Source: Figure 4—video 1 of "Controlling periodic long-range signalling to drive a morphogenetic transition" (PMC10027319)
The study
Starved Dictyostelium cells relay cAMP signals to one another. The authors image signalling and motion of single cells across a population, and use optogenetics, physical blocks and modelling to study signalling centres.

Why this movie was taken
To follow a signalling centre with a rotating wave at single-cell resolution, without perturbation. AX3 cells under agar express Flamindo2 (cAMP sensor, dimmer when internal cAMP is high) and H2B-mCherry (nuclei, for tracking). Left: raw images. Middle: measured cAMP state per cell (red high, blue low). Right: signalling phase (white inactive, red activating, black maximally activated, blue deactivating). White line: spiral curve fitted to maximally activated cells; crosses: axis of rotation and spiral tip. Bottom row: same data zoomed in, with tracks of the tip. Widefield, 10x; such recordings began 5-6 h after starvation and lasted about 2 h. Printed clock (apparently h:min:s) 00:03:05 to 01:59:50; its zero point is not stated. Scale bars 100 µm.

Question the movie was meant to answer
Do the wave's shape and rotation, the path of its tip, and the arrangement of the cells change over time, and if so how?

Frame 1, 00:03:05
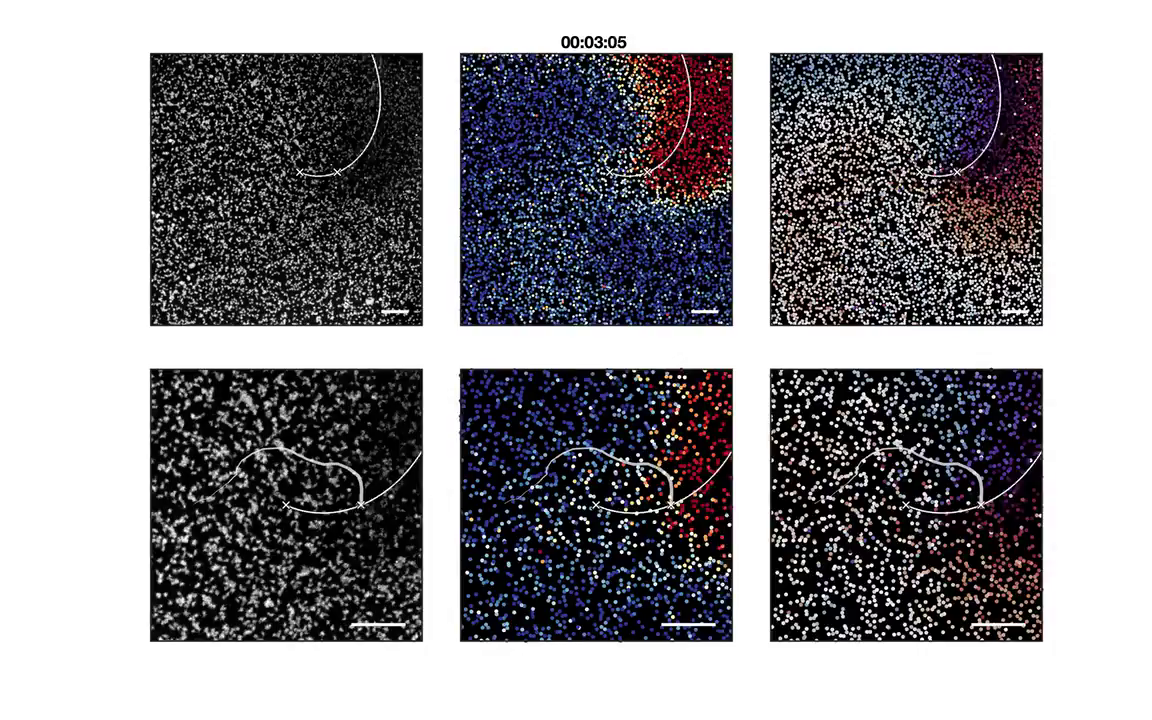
Starved Dictyostelium cells form an excitable sheet. From other work, extracellular cAMP binds the receptor cAR1 and switches on the adenylyl cyclase ACA. Each cell secretes part of the cAMP it makes, which excites its neighbours. Receptor adaptation then shuts synthesis down, phosphodiesterases clear the signal, and a refractory period keeps the wave from turning back. Cells also crawl toward each oncoming wave, so the signal can rearrange the tissue that carries it. The movie asks whether that rearrangement in turn changes the wave's shape, rotation and tip path.

The population is already relaying cAMP as a rotating wave. One broad sector of cells is high in cAMP, matching the dimmed Flamindo2 there, while most others are low. Deactivating cells lie on one side of the maximally activated arm and activating cells on the other, so excitation should be advancing clockwise into resting cells. The tip's track curves the same way and spans nearly 300 µm, and the tip sits well over 100 µm from the fitted axis, so the spiral turns around a wide core. Cells near the axis show mostly intermediate cAMP, perhaps because they are only weakly excited. Cells are spread fairly evenly, singly or in small clumps, with no streams or mound, so aggregation has barely begun.

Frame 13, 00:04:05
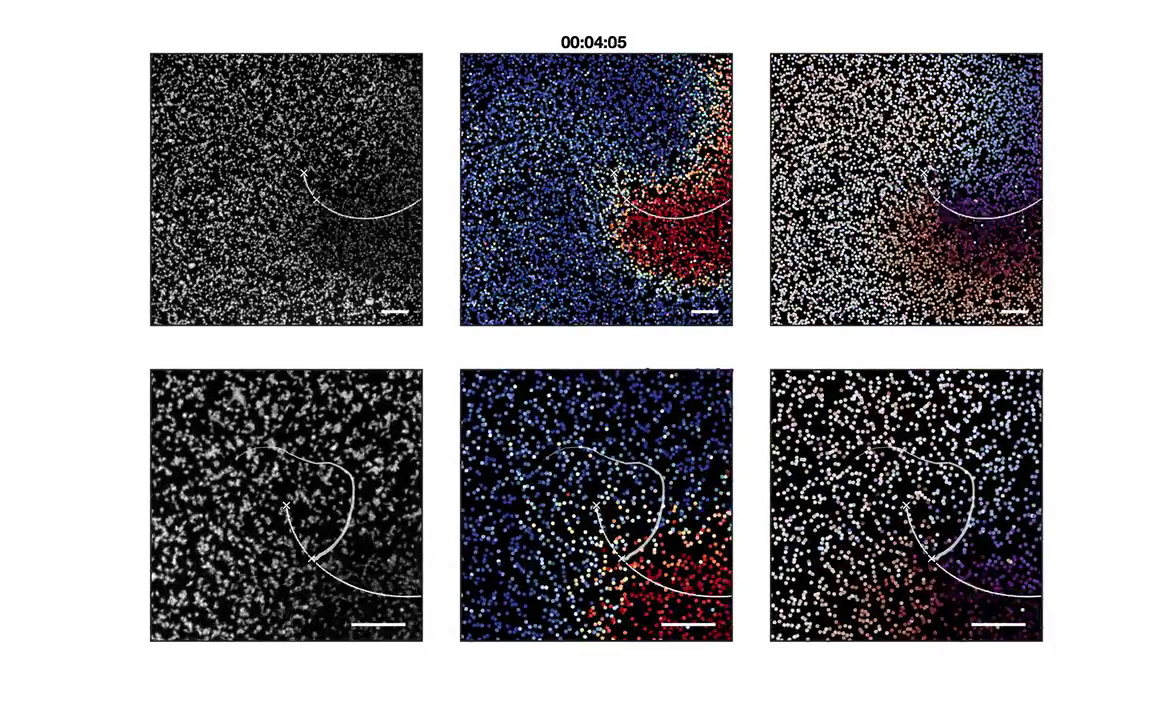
The cAMP wave keeps rotating clockwise, as predicted, by passing excitation from cell to cell. Cells ahead of the arm have switched to high cAMP and their Flamindo2 has dimmed, while many cells that were high a minute ago have already fallen back. The recovering cells probably combine receptor adaptation with cAMP breakdown and secretion, and their refractoriness would stop the arm re-exciting them.

The front in the outer arm advanced roughly 300 µm in this minute, far faster than these cells crawl (about 10 µm/min in other work). The arrangement of cells is essentially unchanged, so the signal has moved through an almost static population.

The tip moved more slowly, about 140 µm, through some 65° around a nearly stationary axis. At this rate one turn would take 5–6 min. The tip now lies somewhat closer to the axis, just over 100 µm away, but part of a turn cannot separate lasting contraction from meandering.

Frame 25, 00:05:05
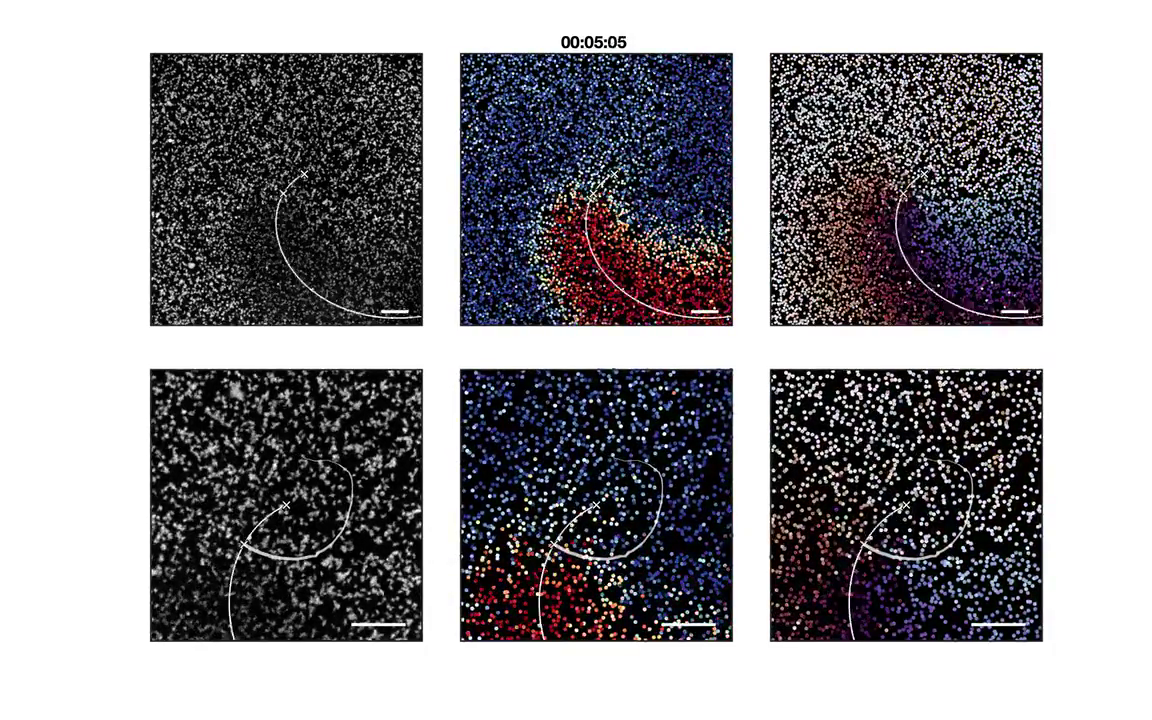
The cAMP wave continues its clockwise circuit as newly excited cells relay the signal into resting neighbours. The high-cAMP front advanced about 250 µm beyond the tip into previously low cells. Meanwhile, cells in the outer arm that were high or deactivating a minute ago now read as low and nearly inactive, so the sheet resets quickly behind the wave. Low cAMP does not by itself mean they can be re-excited, because receptor adaptation probably lasts longer.

The tip turned steadily through some 75° in the minute, suggesting a period nearer 5 min. Its distance from the axis stayed at roughly 105–110 µm, so the slight contraction noted earlier did not continue.

Cells inside the tip's path stayed mostly low or intermediate while the arm swept past outside them, which supports a weakly excited core. They may receive too little cAMP across the sharply curved end of the wave to fire fully. Cell positions have barely changed, so there is still no sign of aggregation.

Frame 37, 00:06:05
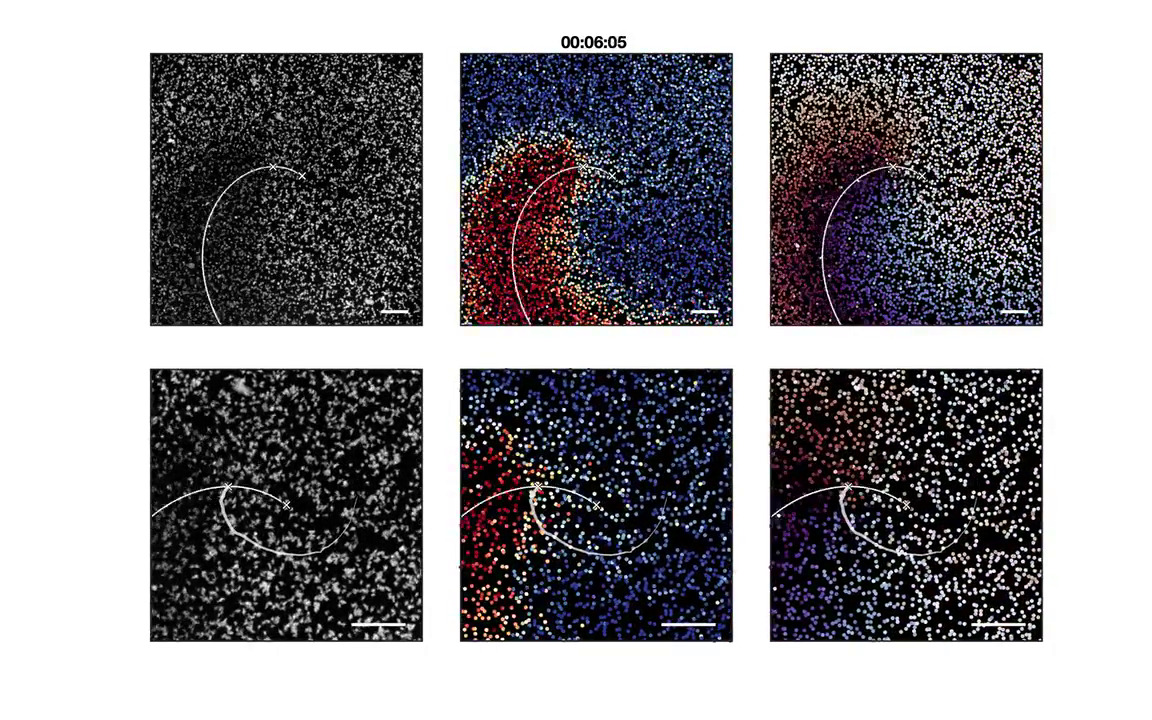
The spiral keeps turning clockwise because cells ahead of it are ready to fire and those behind it have just fired. As the arm moved round, its outer front advanced nearly 300 µm into low-cAMP cells. Near its inner end it spread about 190 µm, with activating cells lying ahead of the tip. Behind it, cells that were strongly high have deactivated to low cAMP, forming a broad recovering zone that is probably still refractory.

The tip moved about 110 µm through nearly 60°, somewhat slower than in the previous minute. Averaged over the three minutes, one turn would take about 5.5 min. Its distance from the almost stationary axis rose to about 115 µm, so the earlier decrease looks more like a non-circular loop, or error in the fit, than contraction.

Cells around the axis remain mostly inactive as the tip passes, and cells have barely moved. So far, excitation is circulating without a visible change in cell arrangement.

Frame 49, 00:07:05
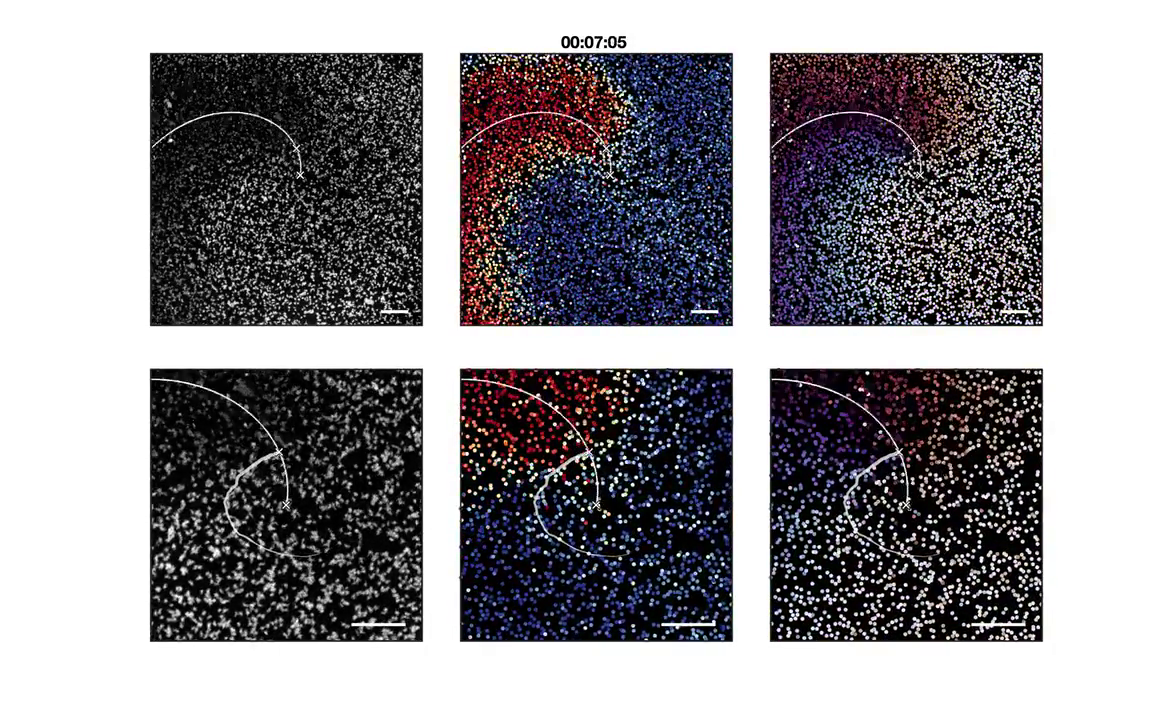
Each cell fires only briefly in the cycle, which lets the wave keep turning. Near the inner end of the arm, cells that had just become high in cAMP a minute ago are still high or only starting to fall, while those further behind have already dropped to low. The high phase in the arm lasts about 1.5 min (time above the half-way level), leaving about four minutes to recover, probably as phosphodiesterases clear the signal and cAR1 de-adapts. The cells previously marked as activating have now fired, with Flamindo2 dimming among them, and the outer front has advanced about 300 µm.

The tip moved about 120 µm, or some 65–70°, around a nearly fixed axis, keeping the period near 5.4 min. Its radius fell to about 100 µm after last minute's rise, so the loop is uneven rather than steadily shrinking. A few cells near the axis reach intermediate or higher cAMP, consistent with patchy, weak excitation of the core. Cell arrangement is unchanged.

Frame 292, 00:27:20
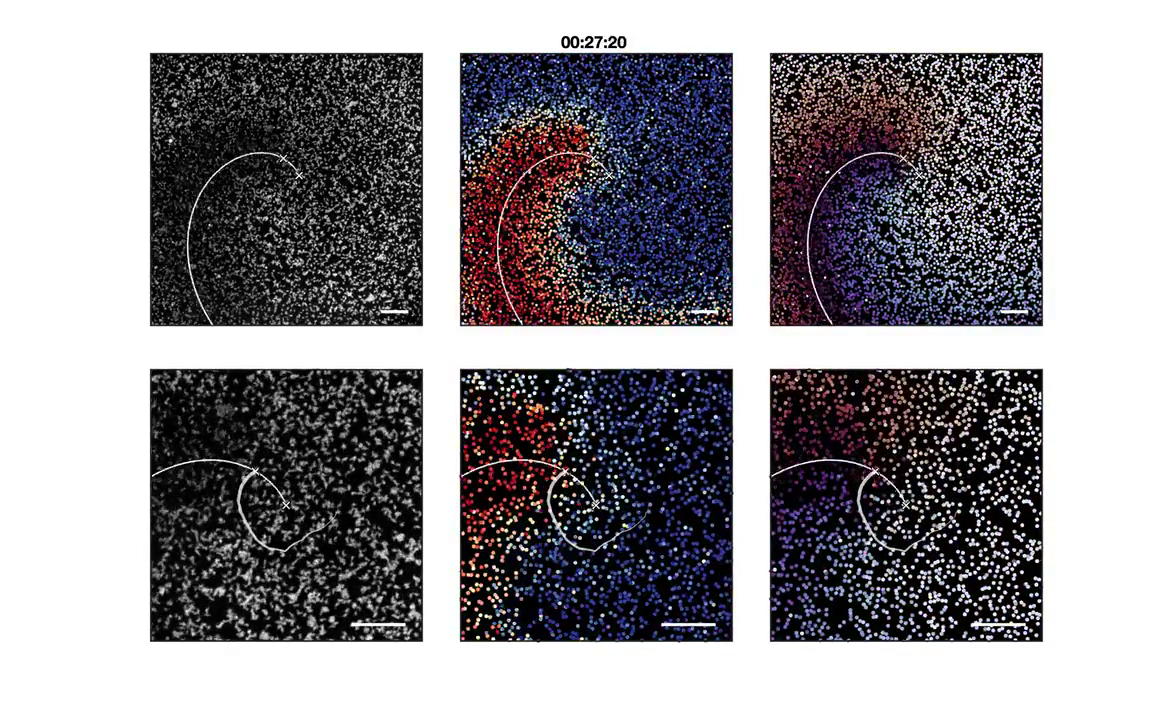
The cells are sustaining the same clockwise cAMP wave around a smaller, somewhat faster circuit. Over the last four minutes the tip made about four-fifths of a turn, putting the period near 5 min, compared with about 5.4 min earlier. Its distance from the axis, 100–115 µm before, now mostly lies between about 65 and 105 µm, on a lobed rather than circular path. The unevenness noted earlier was real, but a modest contraction now seems to underlie it.

Rising excitability probably allows the wave to bend more tightly: in other work, repeated cAMP pulses raise cAR1 and ACA expression during early development. Local crowding could do the same, but cells still form a scattered sheet with small clumps and no clear stream, ring or mound. Many cells around the axis remain low or intermediate in cAMP, so a weakly excited core persists. The signal's circuit has changed before any obvious rearrangement of the tissue.

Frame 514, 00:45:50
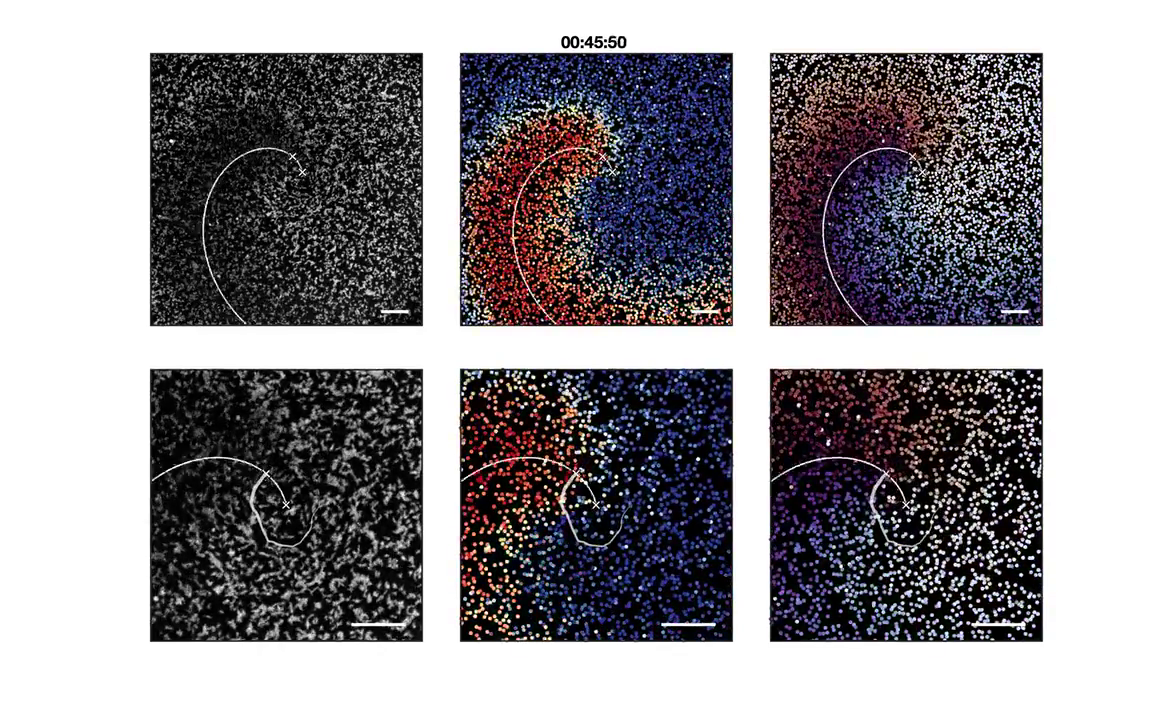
The cells now carry the cAMP wave round a smaller, faster and more tightly wound circuit. Over the latest loop the tip stayed roughly 50–80 µm from the axis, compared with 65–105 µm before, so the modest contraction noted earlier has continued. One turn now takes about 4.5 min rather than 5. The arm lies about 370 µm from the axis where it was about 420 µm away at a similar phase, as expected if successive waves are closer together.

Cells must now become excitable again sooner after firing. Rising receptor and ACA levels, or faster cAMP clearance, could explain this. Cells 75–100 µm from the axis, which barely responded before, now swing fully between low and high, so the weakly excited core has shrunk without disappearing.

Near the axis, cells now look more elongated and joined in short chains with larger gaps, probably early chemotactic clustering. They have also begun a slow anticlockwise drift around the axis, about 1–3 µm/min within roughly 100 µm of it. This is opposite to the wave and is what cells turning to meet an oncoming clockwise front would do. Inward drift is still under about 1 µm/min and there is no ring or mound, so whether movement drives the contraction remains open.

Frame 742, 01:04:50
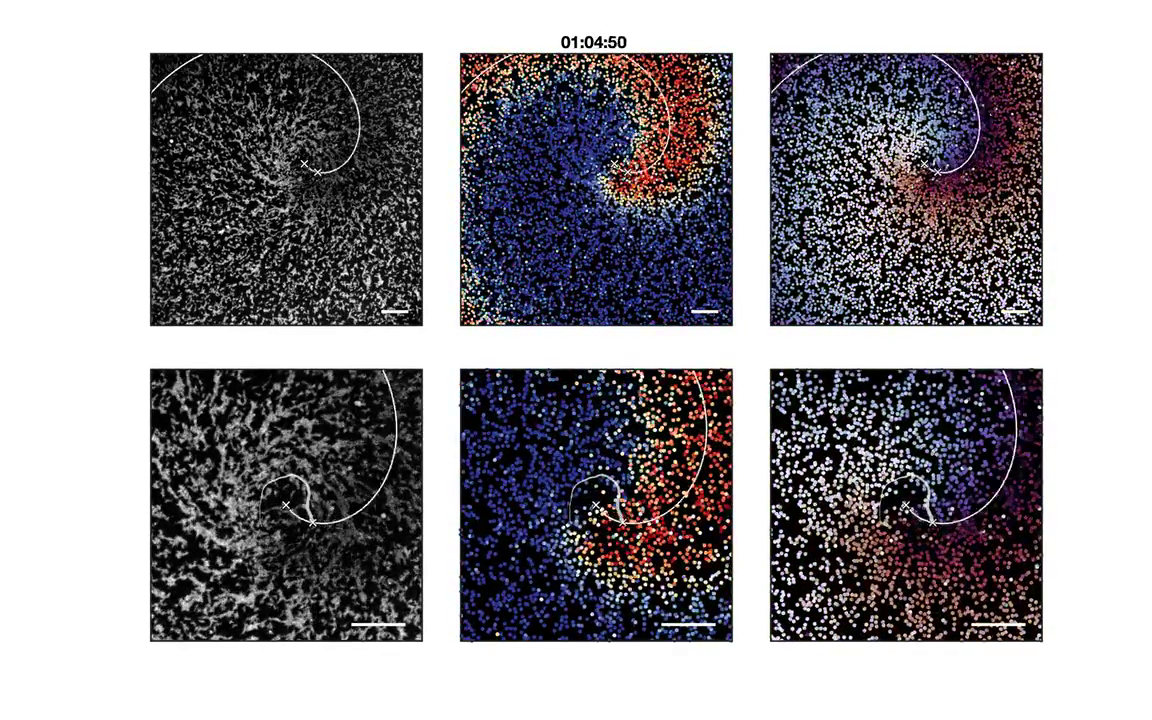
Cells are now drawing in around the signalling centre while still carrying the clockwise wave on an even tighter, faster circuit. The latest tip loop runs about 40–60 µm from the axis, down from 50–80 µm, and one turn takes about 4.1 min rather than 4.5. At a similar tip phase, the arm lies roughly 310 µm from the axis, compared with 370 µm before, so successive waves are more closely wound.

Cells beside the axis have joined into longer, denser chains, many of them pointing inward. Cells 150–250 µm out now drift inward at about 2 µm/min. This is probably chemotaxis: waves travel outward, so cells crawling toward each oncoming front move inward. Nearer the centre the front sweeps round more than outward, and there cells mainly circle anticlockwise at roughly 2–3 µm/min, against the wave. Cells also look sparse inside the tip's loop, with denser groups around part of it, perhaps the start of a ring. The sensor dims within the arm, but the nuclear positions also show this gap.

Crowding could now reinforce the contraction by strengthening cell-to-cell relay. It began before clear clustering, however, so rising excitability probably contributed first.

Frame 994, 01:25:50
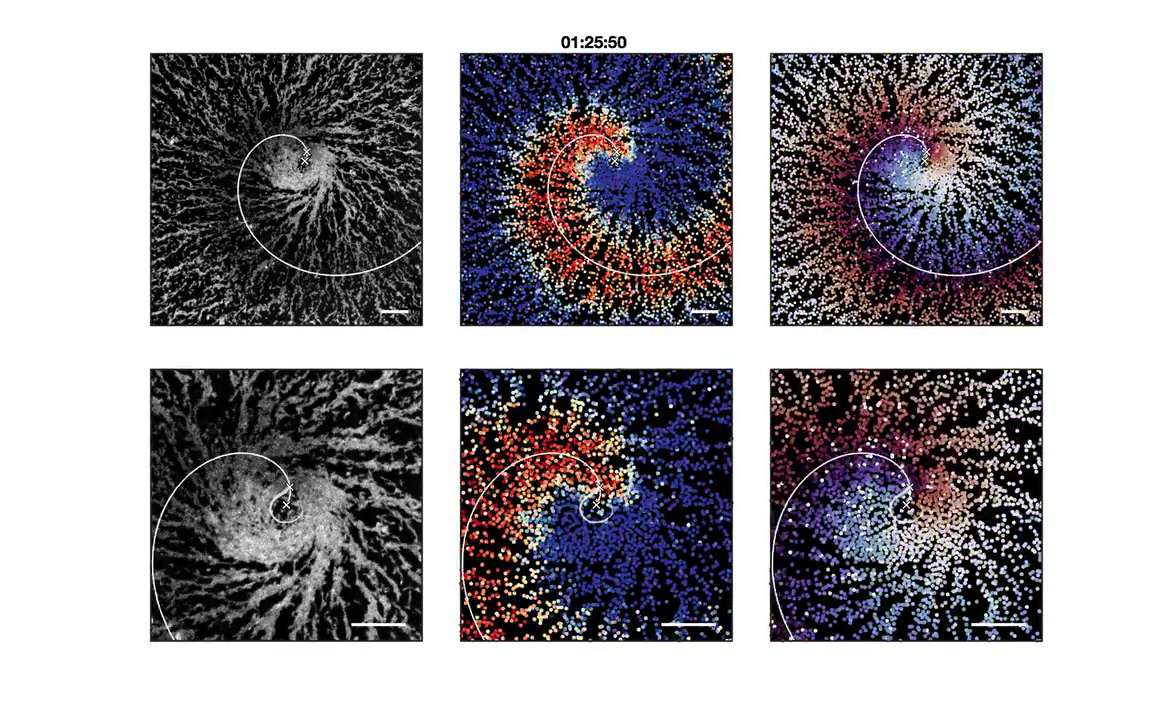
The cells have gathered into an aggregate of their own making: the wave guides them inward, and their crowding probably helps it turn faster. They now converge on the centre in radial streams across the whole field, with inward drift of 3–4 µm/min beyond about 160 µm. This is chemotaxis toward successive outward waves, probably helped by head-to-tail adhesion and by cells relaying cAMP along each stream.

Around the axis, nuclei are packed into a dense, uneven mass with a small sparse centre, supporting the start of a ring suspected earlier. Streams bend as they join it, because the cells keep circling anticlockwise there at roughly 2–4 µm/min with little inward drift, probably as they turn to meet the clockwise wave. Circling rather than crossing the centre may keep it open.

The tip now circles roughly 25–35 µm from the axis, down from 40–60 µm, and a turn takes about 3.7 min rather than 4.1. The arm is much more tightly wound: the distance between successive turns has fallen by about 30%. Cells still stay high for about 1.5 min per wave, so the shorter cycle comes almost entirely from a shorter low phase. Denser cells would strengthen local relay and let the wave bend more sharply, but rising excitability or faster cAMP clearance could contribute, so cause and effect remain unseparated.

